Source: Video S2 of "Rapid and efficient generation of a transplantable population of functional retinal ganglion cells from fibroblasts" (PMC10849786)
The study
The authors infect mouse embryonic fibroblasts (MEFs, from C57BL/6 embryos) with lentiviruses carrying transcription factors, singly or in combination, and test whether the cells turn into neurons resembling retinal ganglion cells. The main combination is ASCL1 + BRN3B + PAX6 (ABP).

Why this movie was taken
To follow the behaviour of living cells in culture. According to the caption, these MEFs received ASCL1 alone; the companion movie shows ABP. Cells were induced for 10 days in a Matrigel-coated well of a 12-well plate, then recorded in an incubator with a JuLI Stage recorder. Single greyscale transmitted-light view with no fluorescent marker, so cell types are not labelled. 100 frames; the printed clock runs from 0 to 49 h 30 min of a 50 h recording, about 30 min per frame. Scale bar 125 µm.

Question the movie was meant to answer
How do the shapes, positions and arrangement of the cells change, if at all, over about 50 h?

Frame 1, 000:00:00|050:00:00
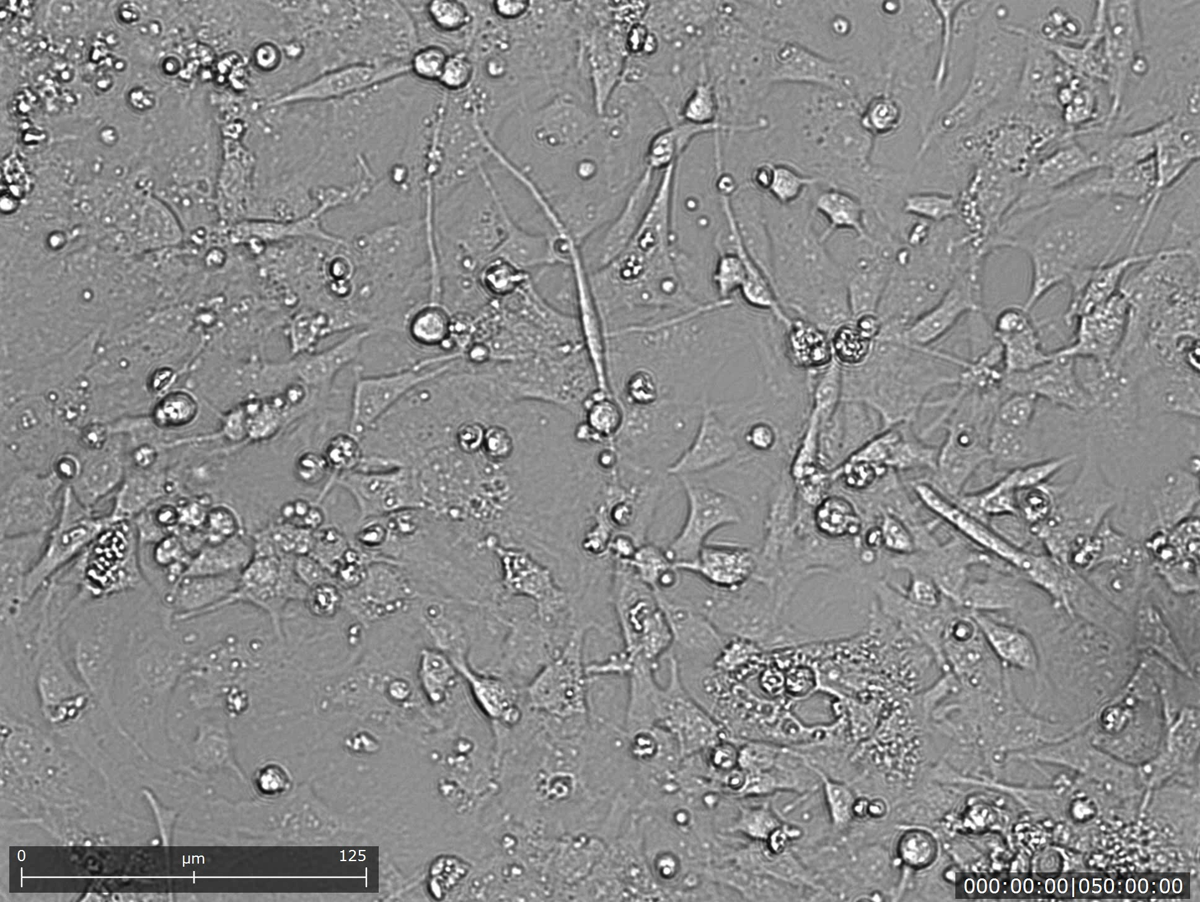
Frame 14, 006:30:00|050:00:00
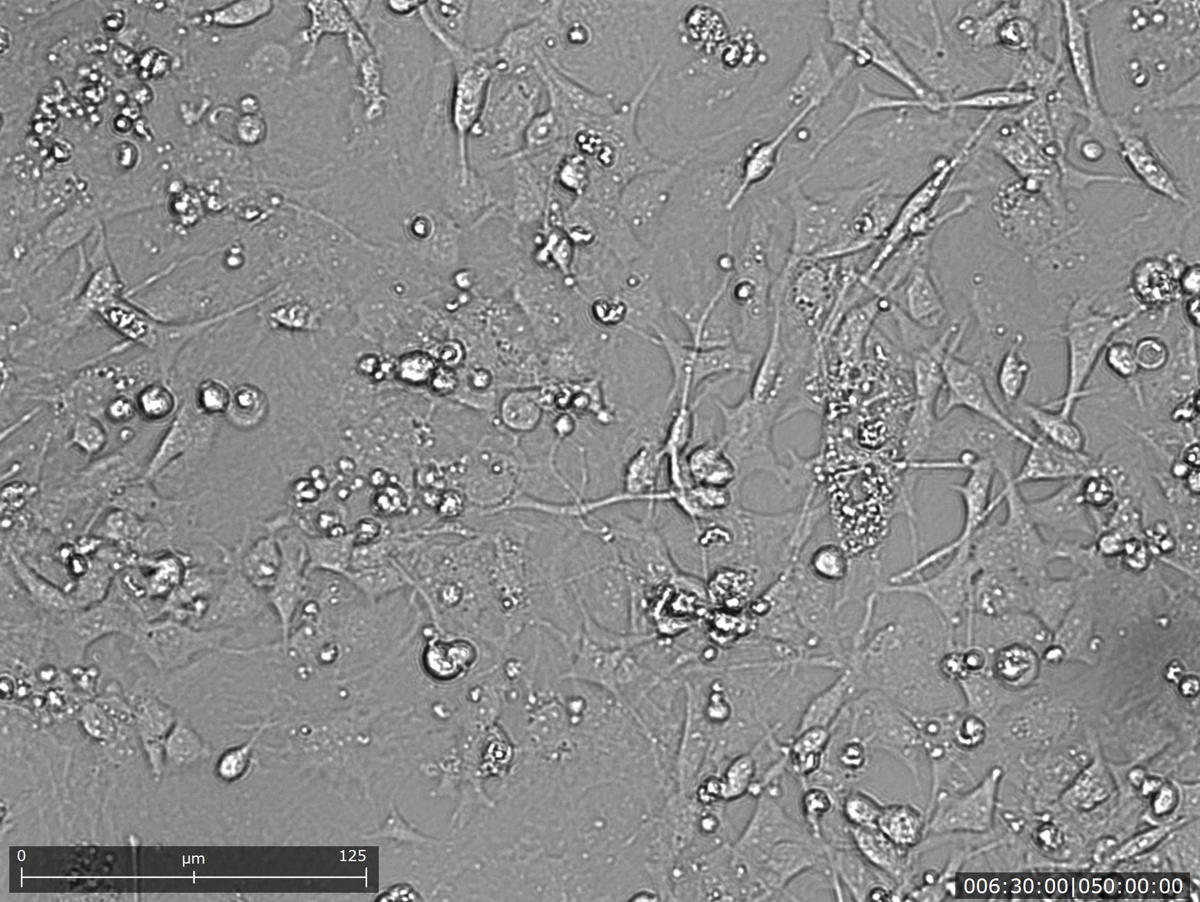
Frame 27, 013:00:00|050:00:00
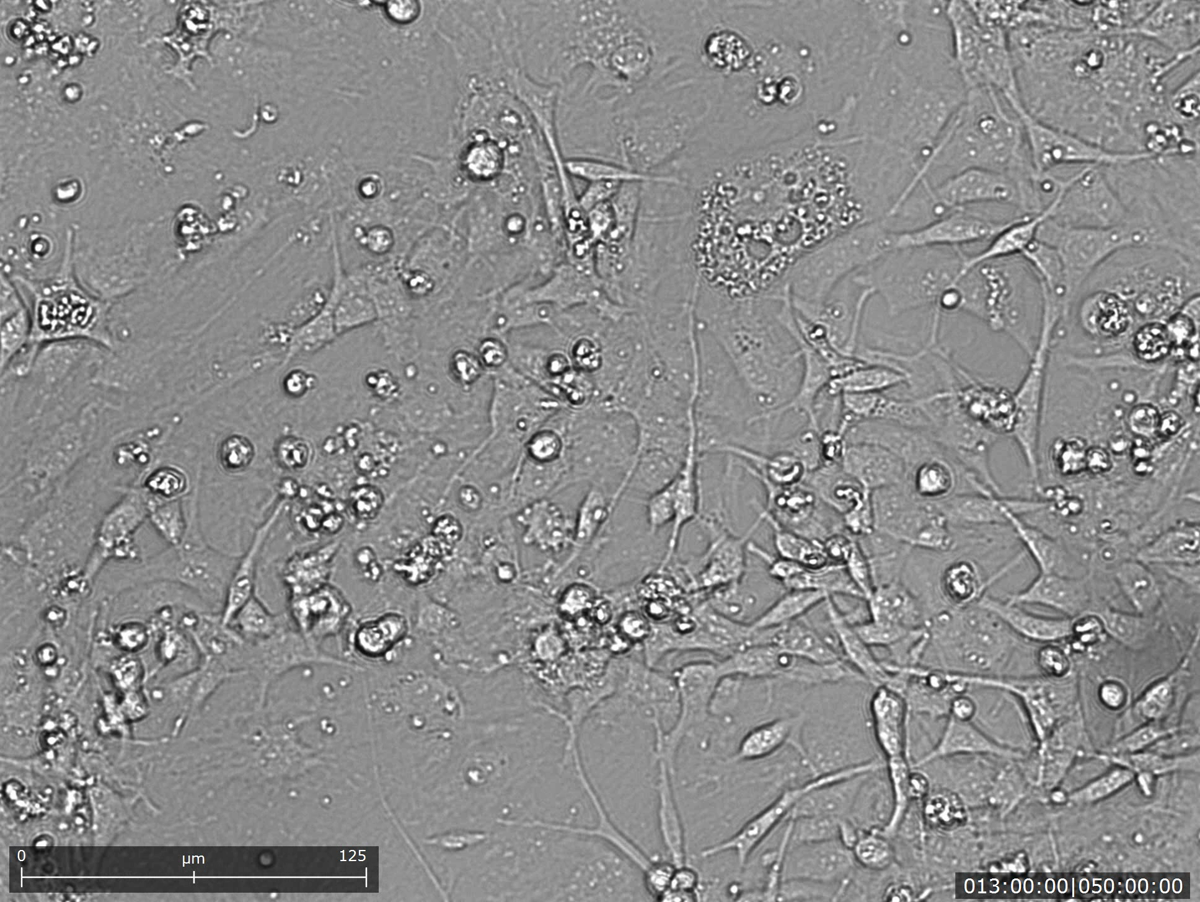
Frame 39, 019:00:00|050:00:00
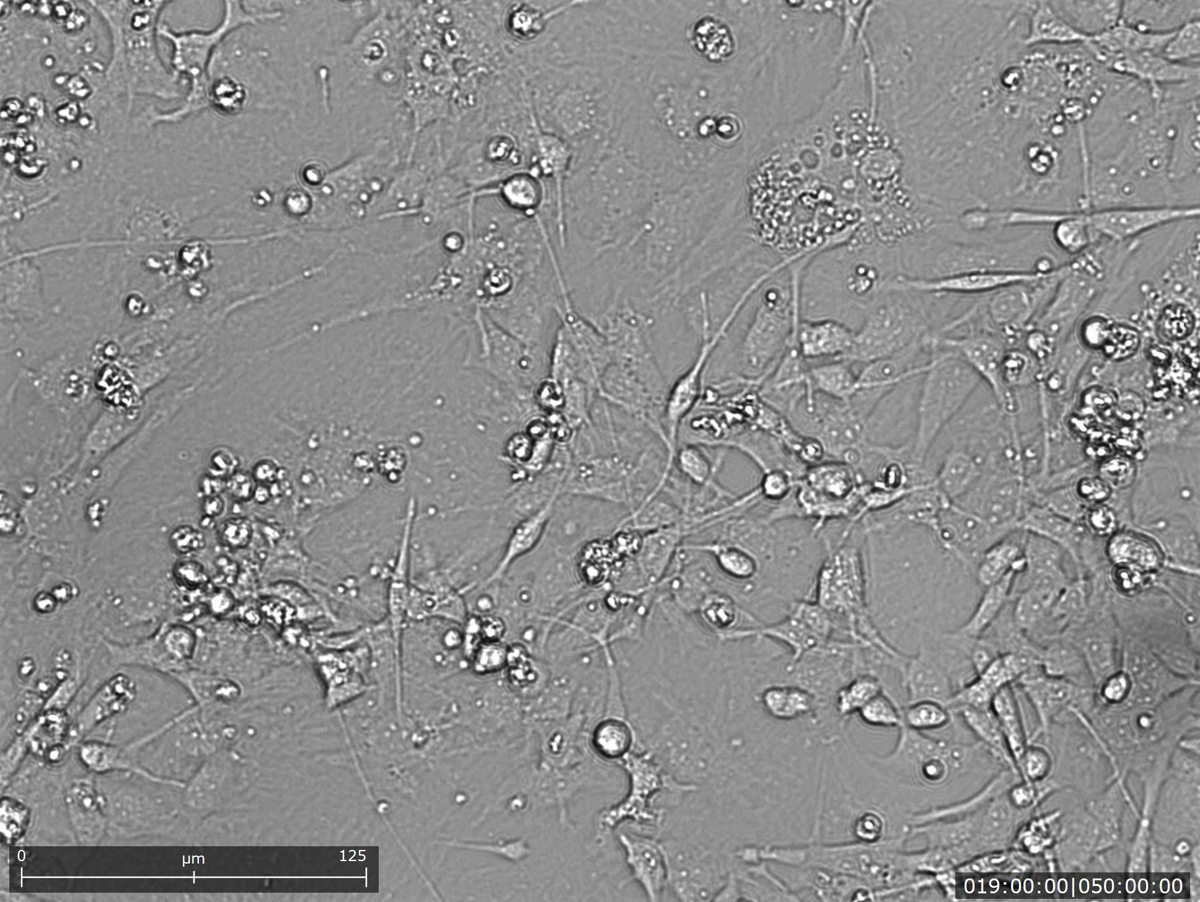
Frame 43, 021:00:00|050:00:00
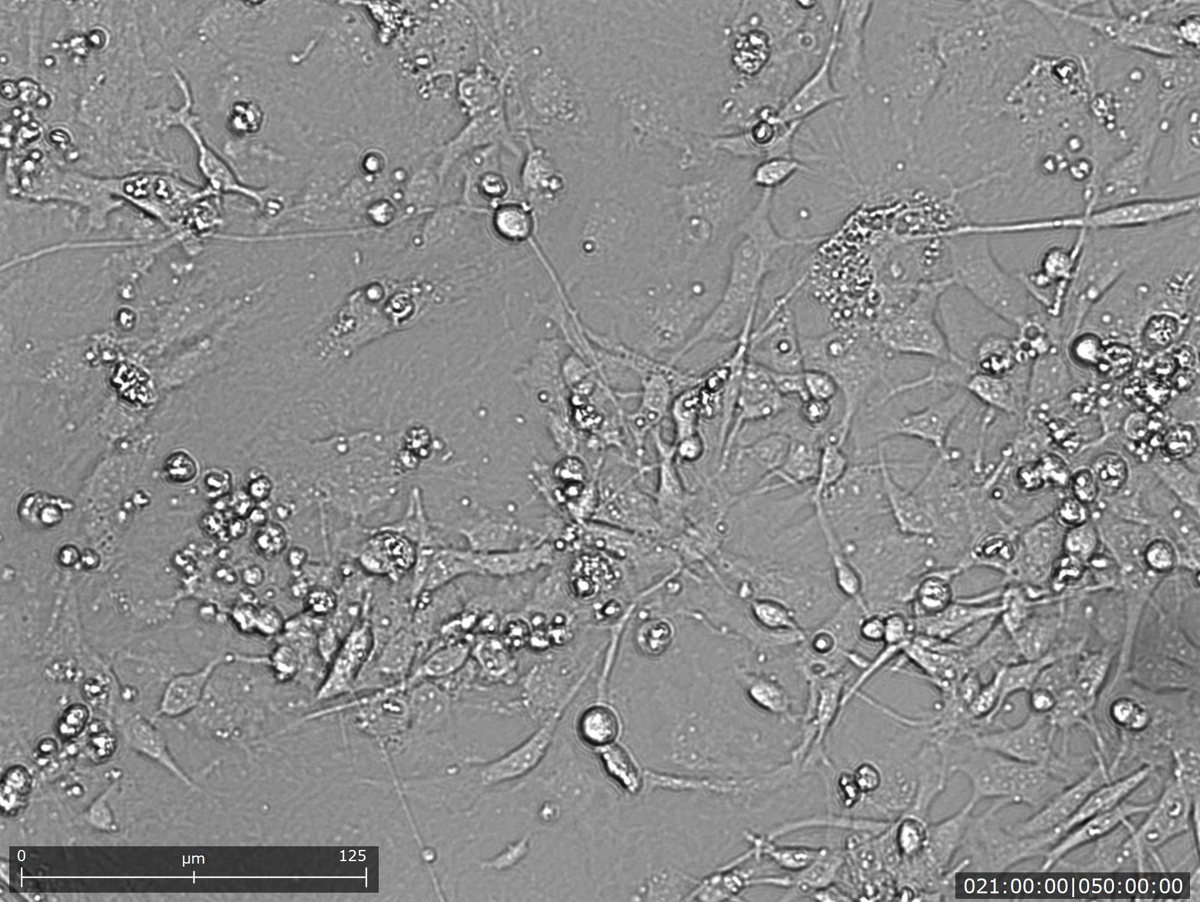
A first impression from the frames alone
A giant granular cell migrates for about 30 h, rounds within about an hour and never fully respreads. Seen: the cell alternates between spread sheet and narrower moving form until about 31 h. It is a granule-packed sphere by frames 64-66. It shows a brief ragged skirt around frames 77-78, then stays a compact granular mass to frame 100. Established: healthy migrating cells can round reversibly, whereas dying cells usually fragment or bleb within hours. Inference: about 18 h of compactness without obvious disintegration fits neither simple death nor a normal migration cycle well. Senescence, multinucleation, overload with engulfed material or an adhesion defect are candidates. The background predicts no such cell type.

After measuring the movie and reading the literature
Granule-filled giant cell rounds up, possibly dies
One large granule-filled cell crawls for 31 h, rounds up within 30 min, loses its smooth edge about 5 h later and stays a granular clump; it may well be dead, because another granular cell in the film blisters and leaves a similar clump for 32 h, but no viability test exists.

Whether this cell died cannot be settled: no viability dye was used, and the one indirect test did not support a simple corpse. The granule pattern was no more fixed after the proposed death than before (median frame-to-frame correlation 0.50 against 0.47), apart from short rigid stretches.

The observation itself is real, for one cell in one movie. A large cell, packed with refractile granules around clear vacuoles, can be followed from the lower right to the upper right and back to the centre-right over 31 h. It covers about 2,300 µm2 when cleanly spread and moves at roughly 7-16 µm/h (hand-placed positions). Between frames 63 and 64, one 30-min step, the sheet vanishes and a smooth granule-filled sphere stands in its place, its ring 18-20 µm wide. Focus, frame order and drift look sound.

The compact phase has two stages. For about 5 h the sphere has a dark continuous rim; at frame 75 the rim is lost and does not return (ring grey level 67-84 apart from one misfit, then 93-106). The granules then form a lobed clump beside a pale compartment. No granular sheet re-forms.

The first reader argued that 18 h of compactness fits death poorly. The same movie weakens that. A smaller granule-loaded cell is spread with processes at frame 34, shows clear blisters at frame 35, and is a granular clump from frame 36 to the end, 32 h, with an almost fixed pattern (0.93). So a cell that looks to have died here left a lasting clump. Its route differed: no smooth-sphere stage. Of four granular cells followed, two became clumps, both in this movie; the two in the ABP movie were not seen to. Death of the giant remains the best single reading, about 0.6, with a live, poorly attached cell at about 0.25. Cause, cell type and granule origin are untested.

The source passages found do not mention the cell. Figure 2, the only one with time-lapse stills, shows ABP clustering; Figures 1 and 6 do not identify it; Figures 3-5 and 7 were not opened and the supplement was not available. The nearest known behaviour is that of debris-filled zebrafish microglia that stop, retract, round up and burst (PMC11524473). Contaminating macrophages are documented in such cultures (PMC10721173), and rounding, detachment and rupture is a standard label-free death sequence (PMC6994697). What is left as new is small: the setting, a 5 h rounded stage in one cell, and lasting clumps in two.

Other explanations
1. Live but poorly adherent cell, the pale side compartment being its own flattened cytoplasm. For: the granule pattern does not freeze; compartment with a crescent of granules persists over frames 81-91. Against: no granular sheet re-forms; smooth rim is lost for good; debris attaches. About 0.25.
2. Abortive mitosis, then death or failure to re-attach. For: rapid smooth rounding; second body at frames 64-67. Against: no plate or furrow seen, though granules would hide one. About 0.1 as the trigger; overlaps with the main reading or rival 1.
3. Different object after frame 63. For: 30-min gaps in a crowded field. Against: the sheet vanishes where the granule-filled sphere appears; no other candidate sheet nearby. About 0.05.
4. Senescence or multinucleation. Fits size; untestable here; explains neither sudden rounding nor rim loss.
5. Focus, drift or splice artefact. Not supported.

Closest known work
Nearest, PMC11524473 (opened, passages): zebrafish embryonic microglia with debris-containing vacuoles; dying ones stop migrating, retract, round up and shortly later burst (necroptosis by inhibitor tests). Same: vacuolated mobile cell, rounding, then apparent loss of integrity. Differs: in vivo fish, markers and drug tests, versus one unlabelled mouse cell. Left as new: only the setting, the roughly 5 h rounded stage (1 cell) and the lasting clump (2 cells).
PMC10721173 (opened, passages): contaminating macrophages in MEF-to-neuron reprogramming, found by scRNA-seq. Same culture type; no death of a loaded cell in the passages read.
PMC3312890 (opened, passages): embryonic astrocytes collect and store engulfed corpses in vacuoles in time-lapse. They did not migrate; no such death in the passages read.
PMC6994697 (opened, passages): label-free imaging of rounding, detachment, blebbing and later rupture, versus adherent swelling and lysis. Same class of sequence; drug-treated cell lines.
PMC13694713 (abstract opening only): apoptotic-cell overload linked to multinucleated giant macrophages; lead only.
PMC6796833 (listing only): engulfment by nonprofessional phagocytes; lead only.

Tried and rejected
Area of the compact phase: rejected, saturates at the search disc (474 µm2); ring diameter used for frames 64-74 only. Granule-freezing test on the giant: near its null (0.30-0.43) in many frames with poor centres; with refined centres still no overall change across rim loss (0.47 to 0.50). It went against the death reading and is not explained away; the same kind of test detects a rigid clump in the second cell (0.93). Search in ABP for a sheet-to-sphere event around two granular cells: none found. Large compact granular body entering at lower left at about frame 47, present to at least frame 70 and then under the scale bar: history unknown, not counted. Missing and not possible here: viability dye, macrophage and lysosome markers, control-well counts.

